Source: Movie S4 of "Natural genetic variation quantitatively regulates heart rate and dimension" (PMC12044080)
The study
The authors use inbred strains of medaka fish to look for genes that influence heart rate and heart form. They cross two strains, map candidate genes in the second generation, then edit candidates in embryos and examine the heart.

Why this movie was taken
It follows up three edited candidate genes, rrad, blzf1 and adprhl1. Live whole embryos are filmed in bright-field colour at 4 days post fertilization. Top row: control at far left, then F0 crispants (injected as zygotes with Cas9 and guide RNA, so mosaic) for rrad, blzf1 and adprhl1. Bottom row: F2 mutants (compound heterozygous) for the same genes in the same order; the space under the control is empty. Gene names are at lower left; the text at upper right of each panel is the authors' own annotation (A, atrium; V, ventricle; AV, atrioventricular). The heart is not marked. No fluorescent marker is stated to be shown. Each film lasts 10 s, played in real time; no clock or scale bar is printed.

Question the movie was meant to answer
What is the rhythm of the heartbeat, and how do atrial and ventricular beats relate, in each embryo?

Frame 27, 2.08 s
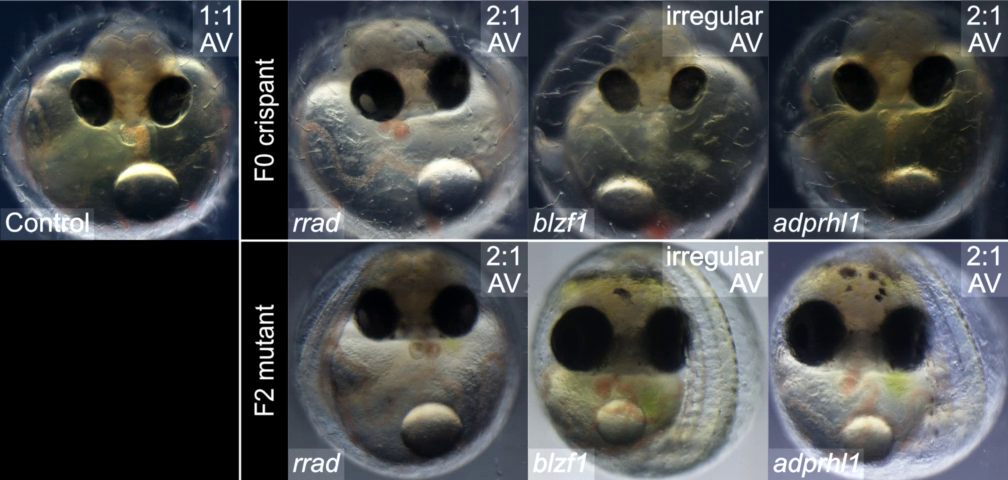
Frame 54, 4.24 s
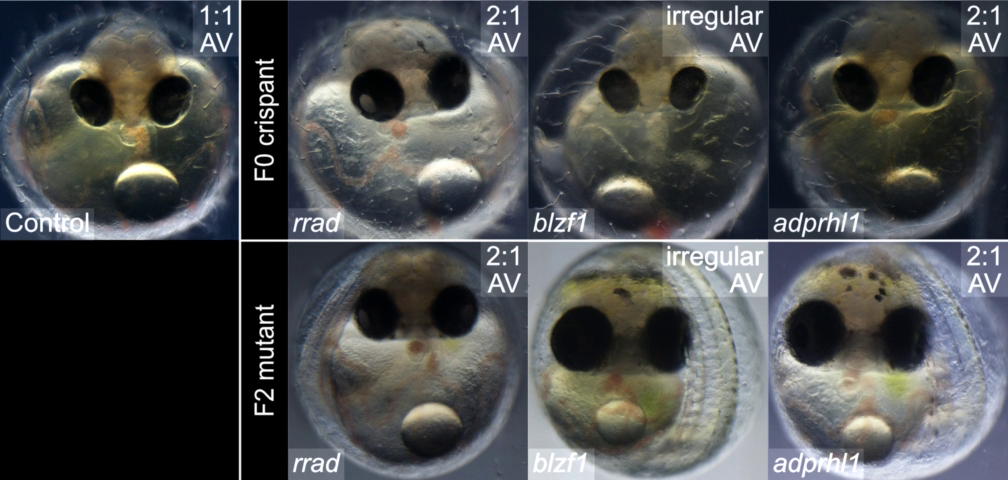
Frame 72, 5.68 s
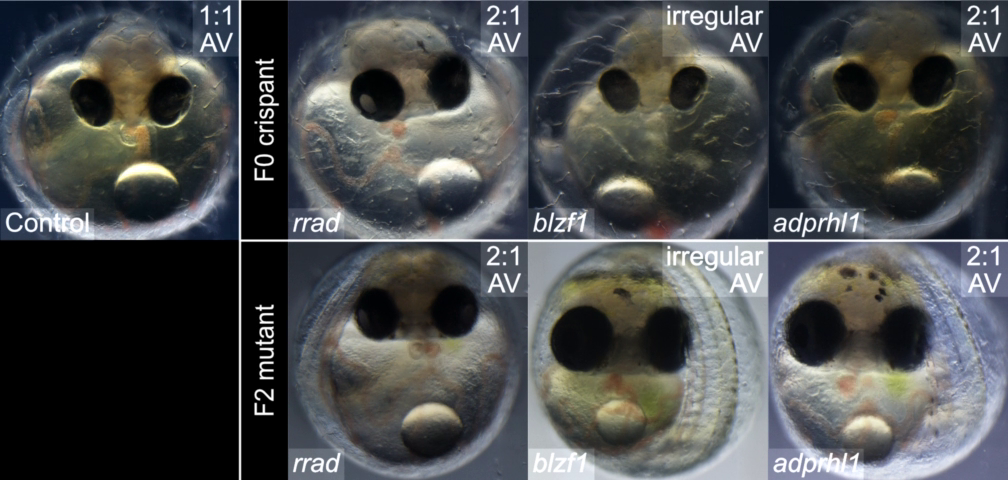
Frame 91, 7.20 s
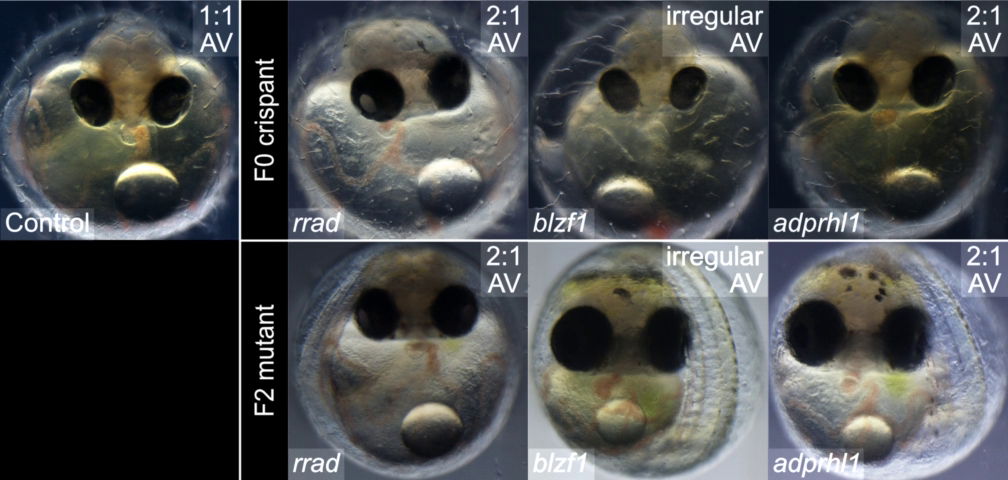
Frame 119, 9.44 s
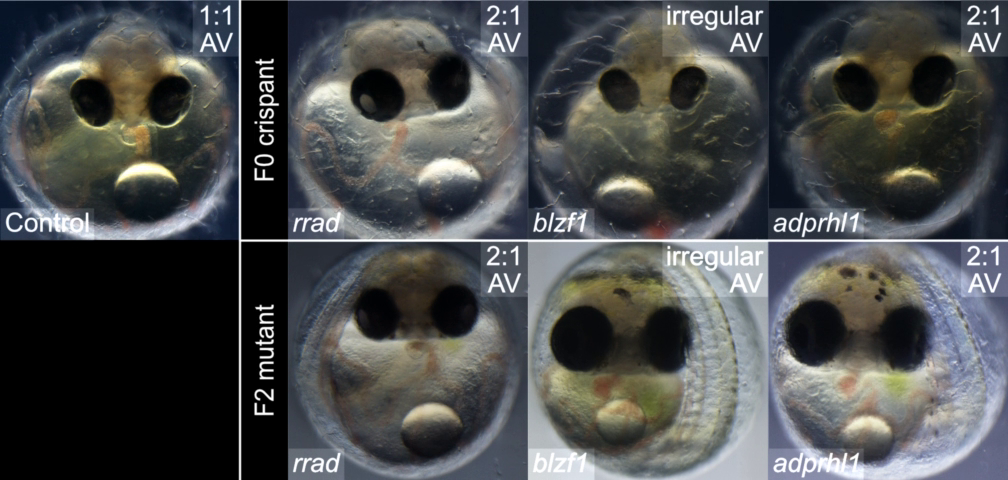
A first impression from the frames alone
The heart labelled 2:1 varies between 2:1 and 3:1 and ends in repeated 3:1 cycles. Seen, from the notes: ejections fall near 1.6, 3.2, 4.5, 6.3, 8.05 and 9.9 s with an atrial beat about every 0.60 s. The last three intervals are about 1.8 s, or three atrial beats, and only the 4.5 s ejection follows after two. The ventricle stays filled across some atrial beats. Inference: conduction is variable and perhaps worsening in this mosaic heart, so the fixed 2:1 label may not describe it. This panel is dark and the contrast is weak, so an ejection could be missed.

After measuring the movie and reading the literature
A "2:1" fish heart often skips two beats
In one gene-edited (adprhl1) medaka embryo labelled as having a 2:1 heart block, the upper chamber beat steadily for 10 s but the main pumping chamber answered every second beat in two cycles and every third beat in four, so the published label and diagram undercount the missed beats.

What cannot be tested comes first: this is one embryo filmed for 10 s, without any electrical recording, and the paper's movies hold no second adprhl1 crispant. The S2 panel is the same film. Cause and generality are therefore open.

A fish heart has one atrium feeding one ventricle, and normally each atrial beat triggers one ventricular beat. The authors label this heart 2:1. I followed the redness of the blood in each chamber. The atrium is a steady clock, 16 beats 0.60 s apart, seen also in its inflow. The ventricle empties at 0.13, 1.55, 3.18, 4.45, 6.25, 8.03 and 9.86 s. The cycles hold 2, 3, 2, 3, 3 and 3 atrial beats: 4 of 6 are 3:1. The first reader was right, except that an ejection at the very start was missed.

The long cycles are not missed ejections. In all four, the ventricle is filled by an atrial beat and its red area stays at 504 px or more (full about 640, empty about 320) until the next beat; in both short cycles it empties in the same window (frames). Some skipped windows show a 10-14% dip, so a feeble contraction is not excluded. Of 300 random measuring regions, 264 gave the same count and 36 did not. In the same movie the control is 1:1 and three other panels labelled 2:1 stay 2:1.

The likeliest reading is variable AV block in which the second atrial beat after each contraction arrives before full recovery: it was answered twice and failed four times. The two answered ejections are later and slower than the four after longer pauses, but one emptying measure overlaps, the differences are one to three frames, and those ventricles were less full. This is a hint. A ventricle excited but too weak to contract remains possible, because adprhl1 acts in muscle assembly; none of 22 Xenopus adprhl1 morphants showed conduction block. Neither 'worsening' nor mosaicism is supported.

The paper partly shows this. Fig. 5D plots the unequal ventricular intervals, but its diagram draws about 12 atrial beats where the film has 16, and the label reads 1:2. Slow outliers among other adprhl1-edited embryos in Fig. 4 are nearer half rate, which fits 2:1 rather than 3:1 elsewhere. Figs 3 and S8 and the movie captions add no rhythm data.

Block beyond 2:1 is known in drug-treated zebrafish. What remains new is a modest correction for one embryo. Next: one-minute voltage or calcium films of several sibling crispants and F2 mutants at one temperature.

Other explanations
1. Missed ejection in a dark panel (fixed 2:1). Test run: area in all 4 skipped windows stays at or above 504 px versus about 320 empty; S2 encoding agrees; 264 of 300 ROIs agree. <3%.
2. Ventricle electrically excited but barely contracting on the skipped beat. For: adprhl1 crispants have disordered sarcomeres (Fig. 5C), Xenopus adprhl1-morphant ventricles carry calcium waves while inert, and a 10-14% area dip occurs in some skipped windows, which could also be back-flow or blood mixing. Against: no substantial shortening, and the next atrial beat fills the ventricle further. Needs voltage/calcium imaging. About 0.2.
3. Alternate Wenckebach / two-level block: predicts lengthening delay across successive 2:1 cycles; here 2:1 cycles come singly, so not testable.
4. Independent ventricular rhythm (dissociation): against, all 6 timed ejections follow an atrial beat at 0.11-0.26 s (20% emptying). <5%.
5. Splice or dropped frames: against, atrial intervals are 7-8 frames throughout. <2%.

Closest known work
Nearest: PMC12044080 (opened), same film, called 2:1. New here: 4 of 6 cycles are 3:1 and the drawn atrial marks are too few.
PMC13665193 (opened at passages): octodrine in zebrafish larvae, 2:1 and >2:1 from mean rates; a drug, not beat by beat.
PMC12785441 (opened at passages): MDPV in zebrafish embryos, 2:1 to higher-degree block.
PMC7005164 (opened at passages): same lab's assay; terfenadine gives 2:1 block in medaka.
PMC5090966 (opened at passages): miR-19b-deficient zebrafish, long action potential; with terfenadine the ventricle skips every other beat.
PMC10969970 (opened at passages): popdc1 zebrafish, 2:1 block.
PMC7390403, PMC4990356 (opened at passages): Xenopus adprhl1 loss, small weak or inert ventricles; none of 22 morphants imaged for calcium showed conduction block, which counts against a general adprhl1 conduction role.
PMC6393571 (opened): human alternating Wenckebach, 2:1-4:1.
No opened paper describes 3:1 block for adprhl1.

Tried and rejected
Progressive worsening: 2,3,2,3,3,3 is no usable trend. Dark panel as cause: rejected. Movie S2 as a replicate: rejected, same film. Non-integer half-emptying intervals (2.35, 2.77 periods): one slow ejection; filling times restore integers. Delay difference as proof of slow conduction: not accepted, since 20-to-50% times overlap and filling differs. My earlier statement of 'no partial shortening' on skipped beats: narrowed, a 10-14% dip exists in some. S2/S3 whole-heart motion traces do not separate chambers and were not used for AV ratio.

